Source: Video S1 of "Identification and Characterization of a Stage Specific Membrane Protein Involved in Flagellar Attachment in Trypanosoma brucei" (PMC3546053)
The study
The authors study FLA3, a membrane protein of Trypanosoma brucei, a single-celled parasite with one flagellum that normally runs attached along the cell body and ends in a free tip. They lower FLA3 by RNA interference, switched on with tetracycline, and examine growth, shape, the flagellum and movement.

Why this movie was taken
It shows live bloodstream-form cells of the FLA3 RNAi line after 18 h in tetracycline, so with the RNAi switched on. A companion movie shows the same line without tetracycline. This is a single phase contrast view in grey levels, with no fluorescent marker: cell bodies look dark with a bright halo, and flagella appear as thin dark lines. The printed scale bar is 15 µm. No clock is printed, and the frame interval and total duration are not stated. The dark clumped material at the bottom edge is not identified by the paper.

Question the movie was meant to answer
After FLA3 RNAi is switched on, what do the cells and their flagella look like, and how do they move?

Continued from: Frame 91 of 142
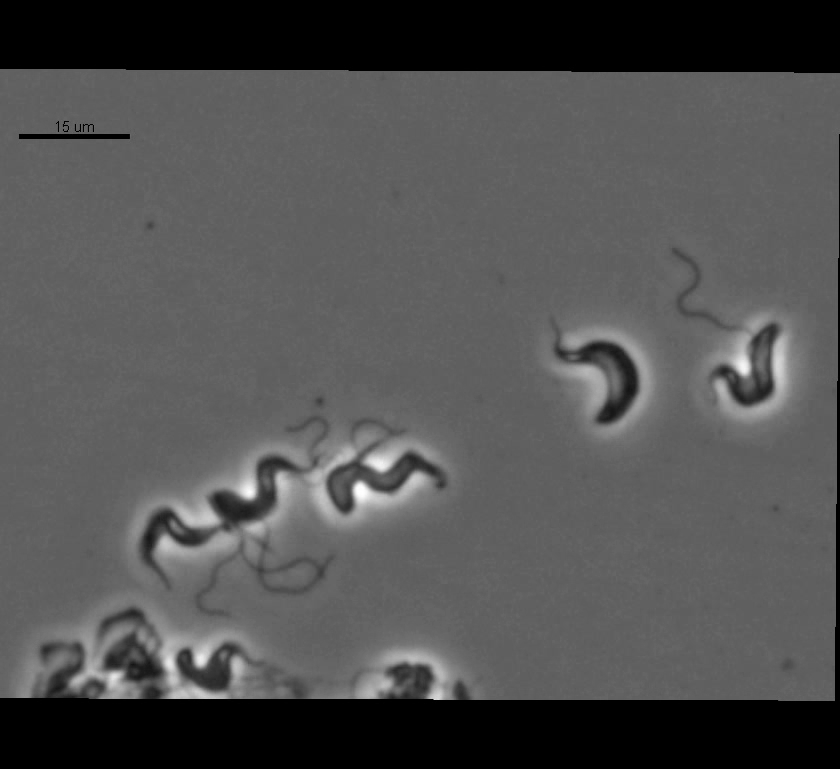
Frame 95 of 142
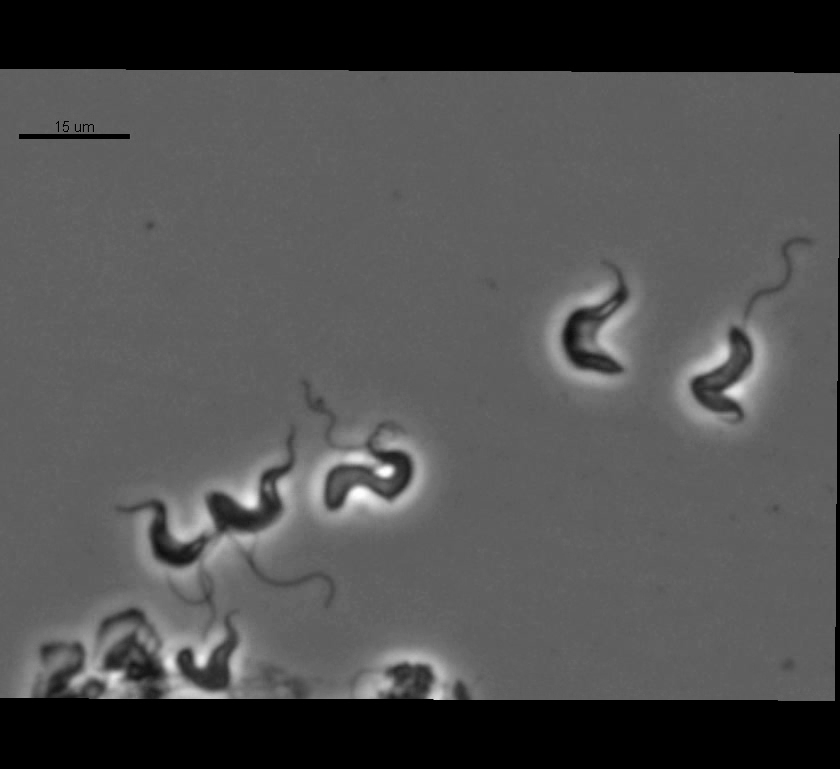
The swimmer now shows how a working flagellum drives the body. A sharp bend forms near its thin anterior end, appears next in the middle and then by the blunt end, while a new bend begins at the front, and the cell advances about 6 µm anterior first, ending its pause. This fits the tip-to-base direction known from other work. *T. brucei* beats have been timed at about 18 per second (PMC4752354), so these frames may miss some, and the anterior-first travel is the safer sign of direction. Attached flagellum is the likeliest driver.

The isolated cell also bends its anterior tip and then the body behind it, while its free flagellum separately loops and reopens from beside the blunt end. My reading of this cell as having one flagellum may therefore be wrong: probably an older, attached one bends the body and a newer one never attached, as when another attachment-zone factor is depleted in bloodstream forms (PMC10551704). The cell moves only 3–4 µm, so the loose flagellum may hinder propulsion.

The lower daughter swings its anterior end from downward to upward, yet the junction holds. The upper daughter's tapered end turns away from the neighbour with no strand visible between them, so any snag has probably released.

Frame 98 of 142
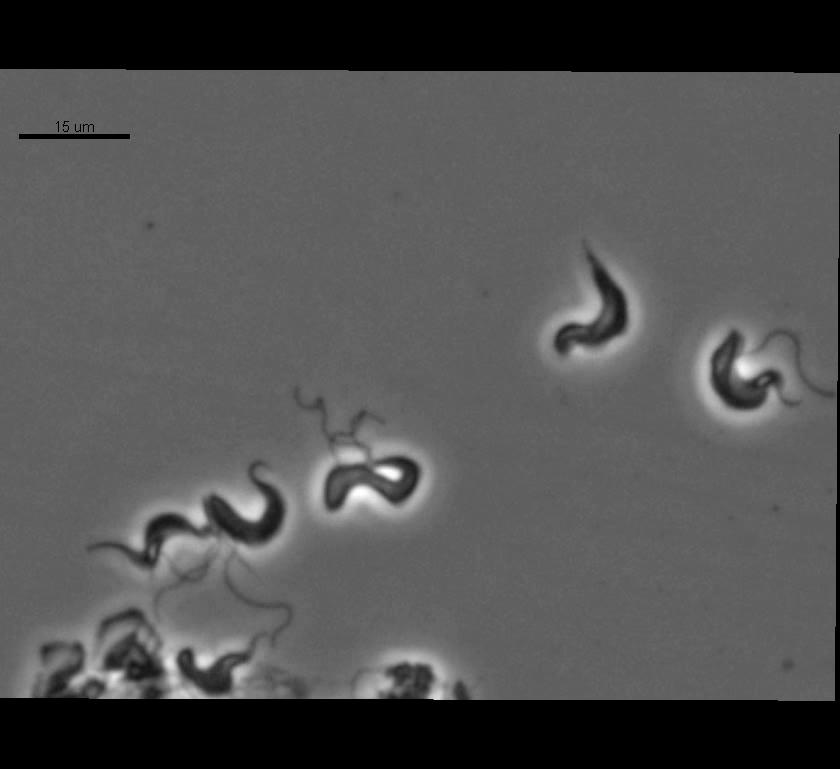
The isolated cell now better supports my two-flagella reading. As its body folds from a zigzag into a U, a fine tip emerges at the anterior end, while a much longer free flagellum arises separately near the blunt end and swings over toward it. The short tip fits an older flagellum still attached along the body; the long one was probably assembled without effective attachment. The cell moves only 2–3 µm.

The swimmer repeats the backward-travelling wave: its mid-body bend shifts to the blunt end, and an opposite bend replaces it. It advances about 2–3 µm, so even a driven body does not progress evenly with each beat.

The neighbour holds its coiled shape and position while at least two free flagella bend and recross, showing how poorly their motion reaches the body. The lower daughter reverses its curvature from a U to an arch, then an S, and the upper daughter curls its anterior end, yet their junction still holds.

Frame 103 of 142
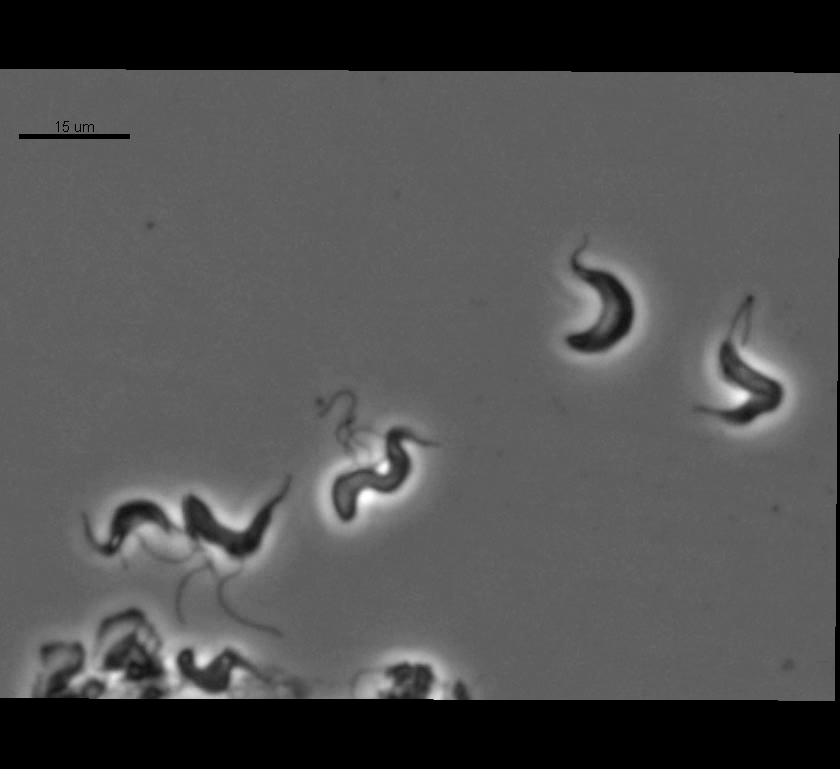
The clearest change is that the neighbouring cell and the pair lose contact. One of the neighbour's free flagella reaches the upper daughter's tapered tip, touches it briefly, then lifts away in an S wave and bunches above its own cell. The linking strand I suspected of being snagged was therefore probably this flagellum brushing past. The neighbour also uncoils, and its anterior end points outward, separate from its free flagella.

Below the joined daughters, three free ends show at once, so the pair has at least three detached flagella. One daughter probably carries an extra one, perhaps from starting another duplication before separating. The lower daughter bends from U to arch, about one cycle, and both shift about 2–3 µm together, as a surviving bridge would allow.

The isolated cell swings its anterior end across while its free flagellum folds into a narrow hairpin, without real travel. The swimmer pauses again, holding a C and hooking its anterior tip.

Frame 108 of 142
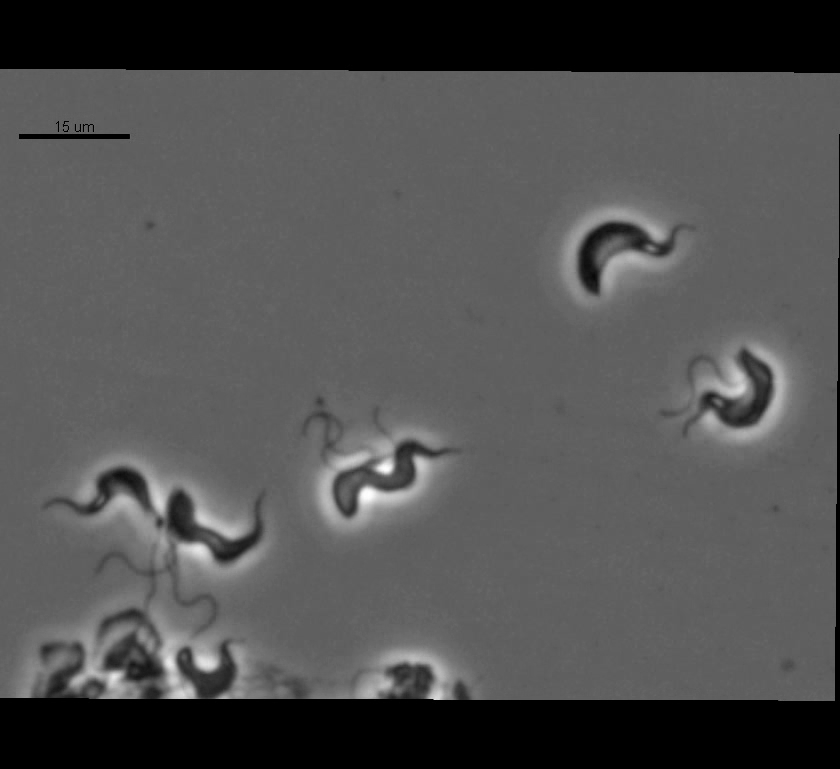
The swimmer resumes progress and turns together, as expected if the force that bends its body also steers it. A sharp kink forms behind its anterior tip and moves back through the middle, while the tapered end swings across to a new heading. A fresh bend appears at the front as the body gains about 8 µm.

The isolated cell's free flagellum opens from its hairpin into an S, nearly straightens to at least 17 µm, then sweeps across to the anterior side, its base staying near the blunt end. That end's own fine tip curls and reopens separately, and both tips show at once, which strengthens the two-flagella reading. The body moves only about 3 µm.

The neighbour barely shifts while three free ends show together, supporting my count of three. The lower daughter completes about one bending cycle; its narrow end now reaches the dark knob, with free flagella hanging beside it. The knob lies close to the upper daughter, so separation is still not shown.

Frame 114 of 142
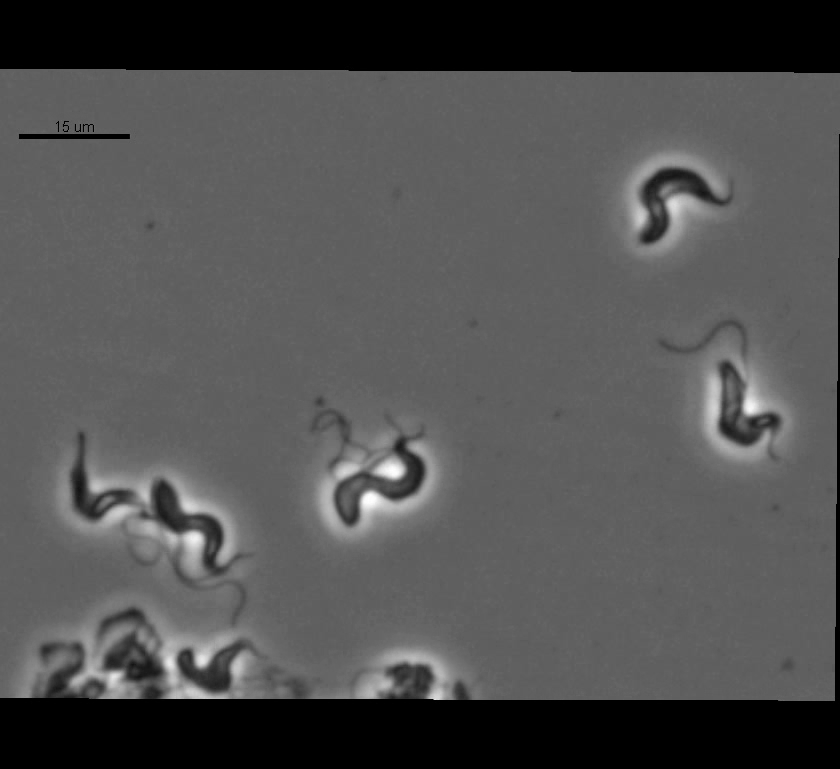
The swimmer pairs thrust with steering again. Two successive bends of opposite sense form near its anterior tip and run back to the blunt end, and the body gains nearly 11 µm behind its thin end. Each bend swings that tip to a new side, so the path curves.

The isolated cell's free flagellum seems to beat the other way. A hook moves outward from mid-length to the tip, and a fresh crest then rises from the base. *T. brucei* is known to make base-to-tip waves as well, and loss of the attachment that aligns the flagellum with the body might favour them, but the sampling could mislead about direction. The base curves round to the flank just ahead of the blunt end, where the pocket should lie. The body refolds but shifts only 2–4 µm.

Three free flagella hang beneath the joined daughters at once, supporting my earlier count. The lower daughter completes about one cycle without breaking the junction. The neighbour curls its anterior end but stays put.

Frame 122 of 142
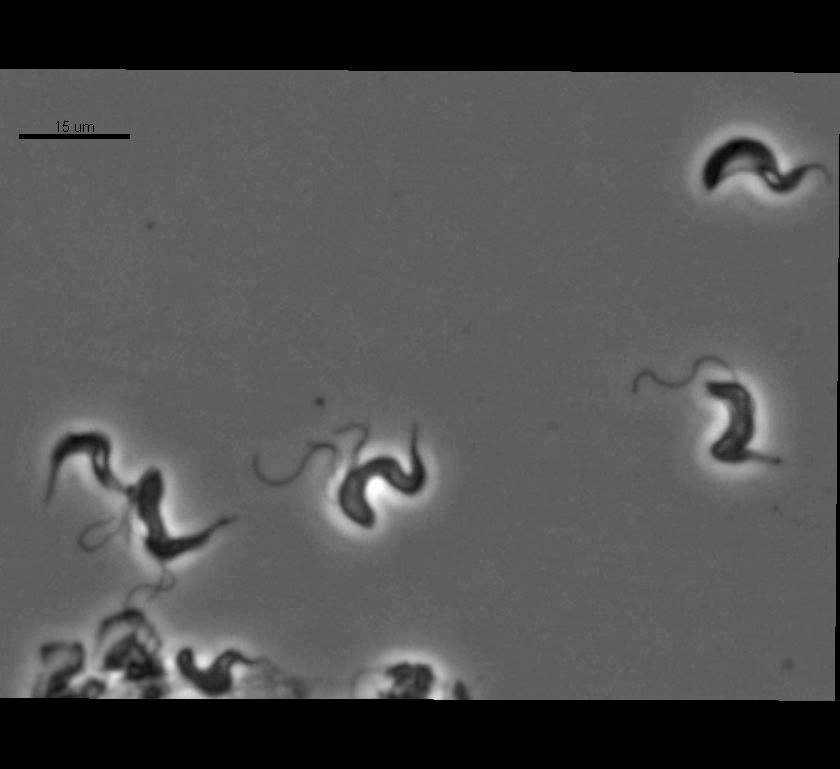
The contrast between driven body and free flagellum is now especially clear. The swimmer runs about 12 µm, thin end first, as its main curve goes from arch to U and back to arch, about one apparent bending cycle. It gains in two surges with a near pause between them, one as the U forms and one as the U gives way to the new arch, so each bend gives its own push.

The isolated cell's free flagellum instead carries several short bends at once, then closes a small ring near its tip, while the body shifts only 2–3 µm. The swimmer's long bends probably reflect a flagellum working against the stiff microtubule cortex; a free axoneme can bend more tightly.

The neighbour uncoils its anterior end, whose tip shows separately from three free lines, the best support yet for three detached flagella. One stretches about 15 µm away, yet the body stays put.

The lower daughter swings its anterior end up, out, up and finally down, and the upper one opens its S into an L. Their junction, with the knob, still holds.

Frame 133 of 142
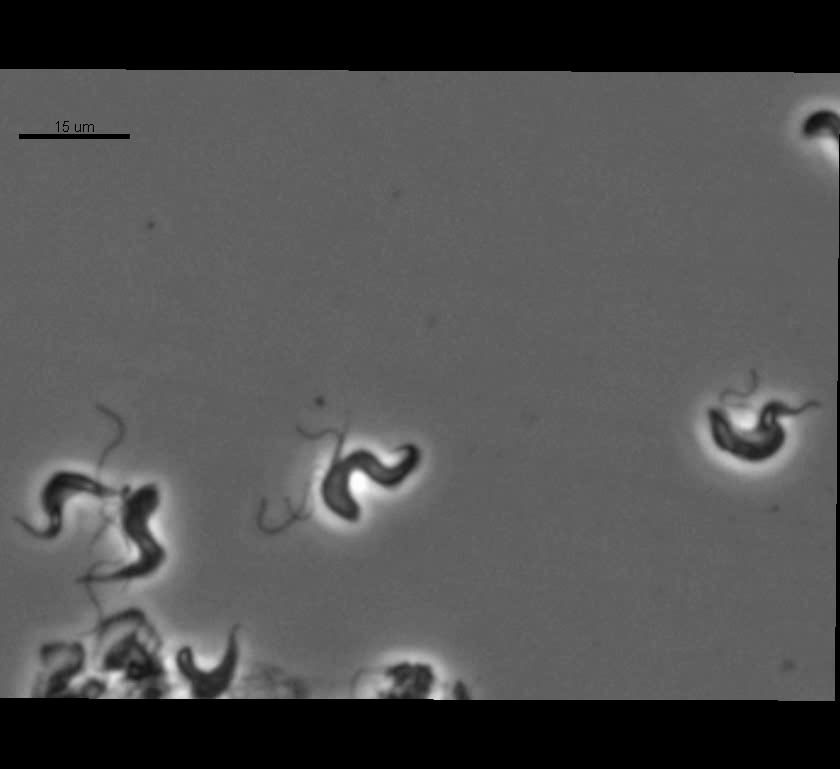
The swimmer leaves the field thin end first after its longest run yet: its blunt end advances about 15 µm. The arch becomes a U, then an S, then an arch again, with the fastest progress as the later bends form. That again fits attached flagellum driving the whole body.

The upper daughter makes its largest swing so far. Its anterior end points away, kinks sharply, then folds back beneath the pair, a strong active bend that suggests it too keeps some attached flagellum. The lower daughter completes at least one bending cycle. The narrow end and knob now show as a thin string beside the upper daughter's flank, so any remaining bridge is slender. One free flagellum beats above the junction while at least two hang below, supporting three for the pair.

The isolated cell's flagellum folds into a hairpin and reopens into waves, but its body shifts only about 3 µm. The neighbour coils and uncoils in place with three free lines. A cell touching the clump also bends without travelling, though it shows no clear free flagellum; it may simply be stuck.

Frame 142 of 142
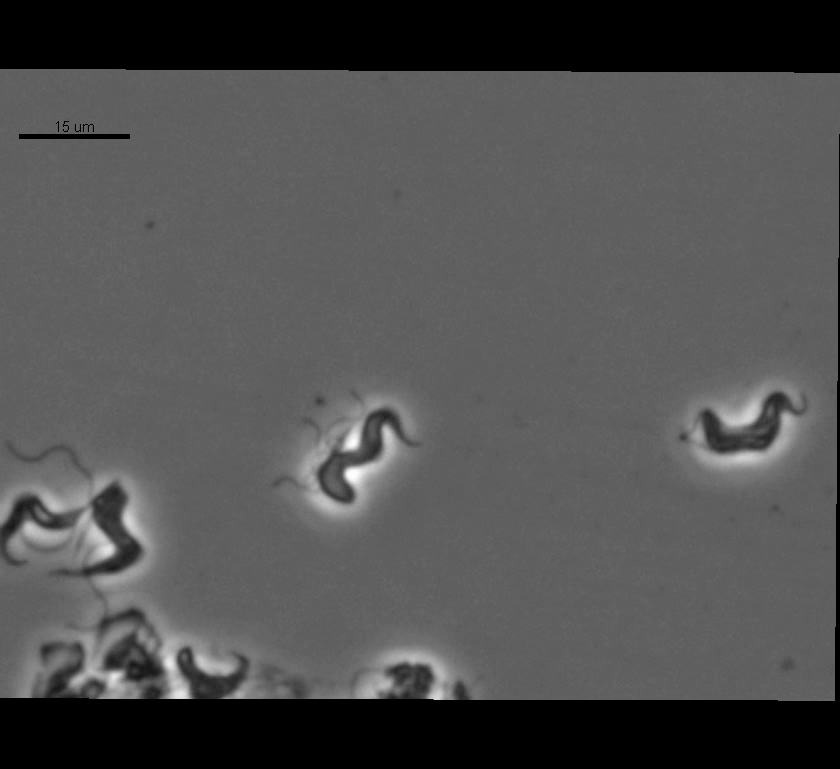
The lower daughter now seems to tow its sister. While its anterior end swings through about two down-and-up cycles, both cells shift about 4 µm toward that end, and the upper daughter follows with its bend little changed. A junction that transmits this pull is probably a surviving cytoplasmic bridge, and the pair ends the movie unseparated, with free flagella still beating above and below it.

The isolated cell's free flagellum sweeps over the body to beyond the blunt end, then mostly disappears against the body, leaving a small loop. This is probably overlap, since a moment's contact would not show reattachment. The neighbour's flagella form a ring, reach out, then spread as at least three free ends, yet its body moves only 2–3 µm.

The swimmer has gone, leaving cells whose motors work and whose loose flagella come with little travel. The companion movie of uninduced cells shows no loose flagella, so this fits failed attachment of new flagella after FLA3 RNAi is switched on, though some uninduced cells also travel little, so the poor travel is weaker evidence.

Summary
*T. brucei* swims by coupling a beating flagellum to its body along an attachment zone. After 18 h of FLA3 RNAi, many flagella lie outside that coupling, though their motors still work. From frame 1, long flagella hang free from the isolated cell (nearly 20 µm of it) and from the cluster. They beat throughout, but the isolated cell mostly folds and turns, ending only about 20 µm from its start. The neighbouring cell, probably with three free flagella (frames 61–133), also stays nearly in place.

One cell with no visible detached flagellum is the contrast. It enters thin end first around frames 34–36, advances from about frame 45, seems to pass bends from anterior to posterior (frames 91–108), pauses at times, and has covered more than 75 µm by the time it leaves after frame 133. It probably retains attached flagellum.

Two cells, probably daughters late in cytokinesis, hinge, whip and shift together but remain joined from frame 1 to frame 142. Bodies carrying free flagella still bend actively, so some probably also keep an older, attached flagellum.

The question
After induction, the cells keep elongated, flexible bodies, but several carry long flagella detached along most of their visible length, apparently still held near the posterior pocket (frames 1, 56, 81, 142). In the companion movie of uninduced cells no loose flagellum is visible, so the detachment goes with induction. The free flagella beat vigorously, yet their cells travel little, while one cell without a visible free flagellum swims directionally (frames 45–133).

The movement answer is weaker than the attachment answer. Uninduced cells also vary: over 8.9 s, three tracked cells ended about 6, 15 and 47 µm from their starts, and tumbling with little net travel is normal behaviour for this parasite (PMC4752354). Poor travel therefore cannot be put down to detachment from these few cells, and speeds cannot be compared because this movie carries no clock. Crossings also obscure flagellar ownership, and neither movie measures FLA3 itself.

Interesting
1. The isolated cell's anterior end bends separately from its free flagellum, with both tips visible (frames 98–108). An old flagellum may stay attached while a new one fails to attach, suggesting that FLA3 is needed mainly to form attachments. The same pattern is reported when other attachment-zone components are depleted (PMC10551704, PMC12831198). Moderately sure. Label the axoneme, attachment zone and basal bodies, and follow old and new flagella after induction.

2. The neighbour probably has three free flagella, and the joined pair at least three (frames 103–133). Flagellar duplication may continue while division stalls; multiflagellated, multinucleated cells follow loss of another attachment-zone factor (PMC10551704). A joined pair in the uninduced movie comes apart after about 7 s, whereas the induced pair never does, but one pair of each, caught at unknown stages, shows no delay. The counts are fairly secure; the cause is uncertain. Count nuclei, kinetoplasts and basal bodies over an induction time course, and time final separation in both conditions.

3. The isolated cell's free flagellum forms tight rings and hairpins, and perhaps base-to-tip waves (frames 68, 103, 114, 122), whereas the swimmer's bends are longer and seem to run backward. Attachment may shape the waveform as well as transmit force. Curvature is fairly secure; direction is not, because published beats reach about 18 per second (PMC4752354) and the frames may be too sparse to follow them. Use high-speed imaging and trace bends in attached and detached flagella.

